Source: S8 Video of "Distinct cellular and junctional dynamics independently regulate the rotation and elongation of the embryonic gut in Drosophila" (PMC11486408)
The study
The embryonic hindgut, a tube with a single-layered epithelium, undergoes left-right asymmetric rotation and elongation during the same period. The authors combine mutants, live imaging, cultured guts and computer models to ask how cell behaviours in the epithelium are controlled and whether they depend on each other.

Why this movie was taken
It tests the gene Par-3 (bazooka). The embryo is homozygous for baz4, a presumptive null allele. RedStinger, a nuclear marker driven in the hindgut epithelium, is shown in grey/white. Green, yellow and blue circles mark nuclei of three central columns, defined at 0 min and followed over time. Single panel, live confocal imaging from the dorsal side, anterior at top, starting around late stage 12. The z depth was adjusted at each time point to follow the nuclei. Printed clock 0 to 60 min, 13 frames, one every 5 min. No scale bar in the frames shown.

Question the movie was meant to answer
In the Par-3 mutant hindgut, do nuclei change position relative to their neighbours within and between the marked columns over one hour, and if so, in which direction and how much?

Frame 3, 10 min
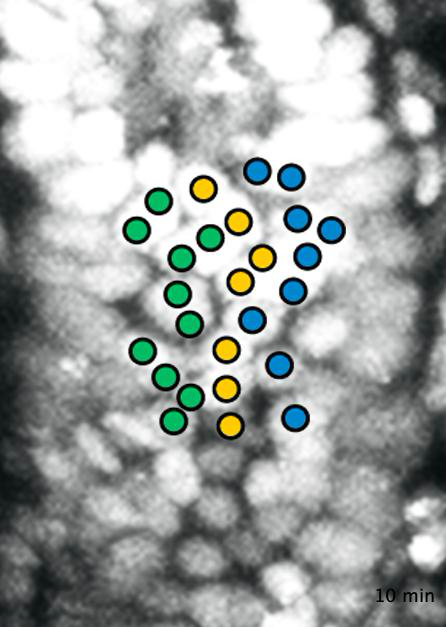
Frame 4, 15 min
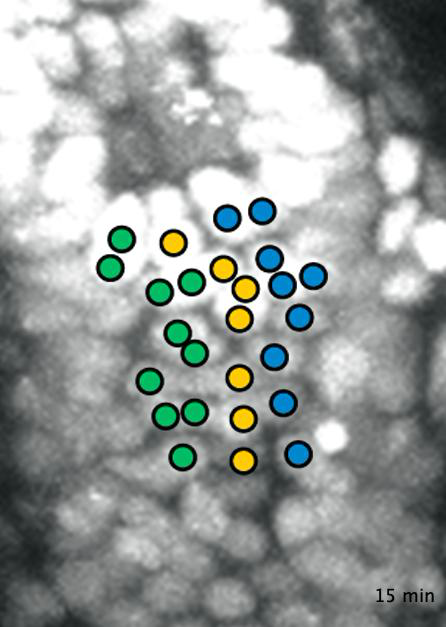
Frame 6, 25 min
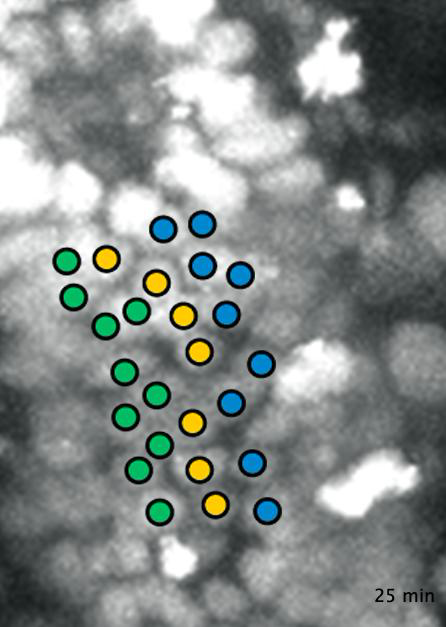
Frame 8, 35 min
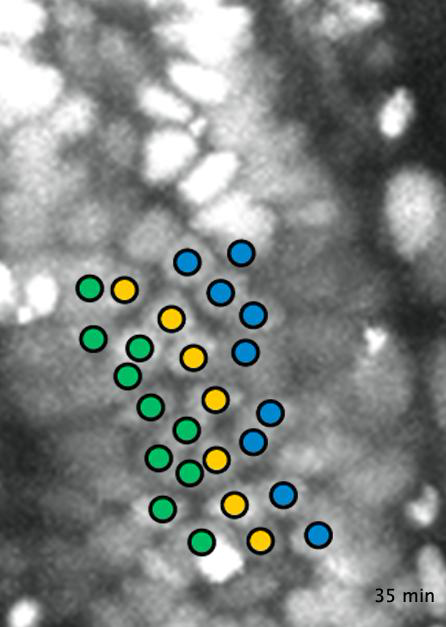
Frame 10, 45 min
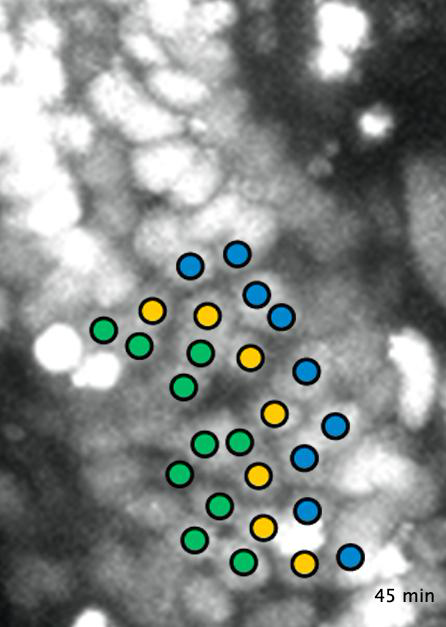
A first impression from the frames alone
The fourth right-column nucleus appears to wedge between the third and fifth, a candidate completed intercalation along the tube without zygotic Par-3. Seen: until about 15-20 min the third and fifth nuclei are close neighbours and the fourth sits to their right. The third and fifth then move apart in most intervals, and by about 50 min the fourth lies between them in single file. By eye, the third-to-fifth distance goes from about one nuclear diameter or a little more to two to three times its 15 min value, and it stays large to 60 min. Known: moving side-by-side cells into line along the axis is how intercalation lengthens a tube, and Par-3 supports it in the germband. Inference: this local, sustained, directional change looks like productive intercalation. The notes stressed failed or reversed moves and did not single it out. Cell stretching, tissue curvature or nuclear movement inside fixed cells could also produce it.

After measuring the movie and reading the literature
One mutant gut cell apparently squeezes between two neighbours
In one tracked fly embryo lacking its own working Par-3 gene, 1 trio among 26 marked hindgut nuclei goes from a triangle to a line as one nucleus moves between two others, which fits the rare leftover neighbour exchanges the paper already counts, but cell outlines are not visible to prove it.

The test that would settle this, a membrane view of the junction between cells three and five, cannot be run: the movie shows nuclei only, and neither S7 nor Fig 3C could be matched to these cells. What follows concerns one trio among 26 marked nuclei in one embryo.

The hindgut lengthens partly because cells push between two cells of a column; the paper says this is rare without zygotic Par-3. The reader picked out an apparent success. In the tracks it is there. Blue nuclei 3 and 5 start 41 px apart with 4 to their right, come within 29 px at 15 min, and end about 104 px apart with 4 almost on the line joining them. The surrounding nuclei stretch too, but predict only 48 px where 106 is seen, and 59-69 where 97 is seen. Adding 10 px of random marking error keeps the trio in 90 of 100 runs; 15 px keeps it in only 51.

Some measurements pull the other way. Inferred adjacency of 3 and 5 ends at frame 9 but returns in frame 11, when nucleus 4 crosses to the other side of the line. Early frames are saturated, contrast around nucleus 5 is weak, and a nearby nucleus jumps 43 px in one step. The same search finds one wedge in the Myo1D track and none in wild type, E-cad or Y-27632. One small patch each cannot give rates.

I favour a residual intercalation at about 60%: it matches the authors' own definition, two column cells later separated by an intervening cell. Nuclear displacement or stretching with junctions kept has about 23%, since most junctions persist as cells slide here, and tracking or depth error about 15%.

The paper makes it unsurprising. Table 1 gives 2.0% in 255 baz4 cells from seven embryos, about five events. As the rate is per 30 min, a patch of 26 would contain one or more with chance roughly 41-65% over 30-60 min, by inference. Fig 3B prints these tracks at 0, 30 and 60 min, though the text uses them for sliding. Zygotic mutants keep maternal Bazooka, so the event says nothing about complete loss of Par-3, and the baz4 chromosome may carry other mutations.

The observation is confirmed; the interpretation is partly supported; cause and mechanism are untested. Only the pointing-out of this trio is new, and its class is already counted in the source.

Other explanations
(1) Nuclear displacement or cell stretching without junction exchange, about 23%. For: cells of this tissue slide with most junctions kept; local stretch is about 1.6-fold; blue 3-5 adjacency returns in frame 11. Against: separation exceeds the local fit. (2) Hand-tracking error or a depth change onto a similar nucleus, about 15%. For: z reset at each time, saturation and weak early contrast, blue 2 jump, detection only 51 of 100 with 15 px error. Against: gradual opening and no swap fits better. (3) Uniform elongation or curvature alone, about 2%: fails the affine test. Whether maternal Baz, which zygotic mutants keep, or a Par-3-independent route explains it is undecided.

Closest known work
Nearest: PMC11486408 (source, opened): same tissue, genotype and tracks, residual intercalation 2.0%; only the pointing-out of this trio is left as new. PMC5997448 (opened, passages): same group; defines and pictures two column cells separated by an intervening cell, 9.2% in wild type and 6.0% in Myo31DF; differs in genotype. PMC2848566 (opened, passages): zygotic baz mutants keep a maternal supply, minimal junction defects at stages 9-11; no hindgut tracking. PMC4400595 (opened, passages): baz4 considered null, chromosome may carry extra mutations, alleles alike in embryonic epithelia; no hindgut intercalation. PMC4251826 (search abstract only): polarised intercalation in the renal tubule.

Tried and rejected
Delaunay exchange counts across five movies: candidate quads appear in all, 2 even in Y-27632 where the paper gives 0.4% ex vivo; and this strict scan did not list blue 3-5 as lost, because it is adjacent in frame 11. So Delaunay is weak evidence either way. Comparing genotypes: one patch each, 0 wedges in 23 wild-type nuclei despite a published 9.3%, so absence has little power and no rate is claimed. Patch elongation: long axis 83 to 108 px in S8, 84 to 113 in wild type, nearly equal, which does not echo the paper's reduced elongation, but a marked patch is not tube length. S7 and Fig 3C as membrane views of the trio: not matchable. Other baz4-like wedges at looser thresholds: one more candidate, green 9-10 by green 8, only at the loosest setting.

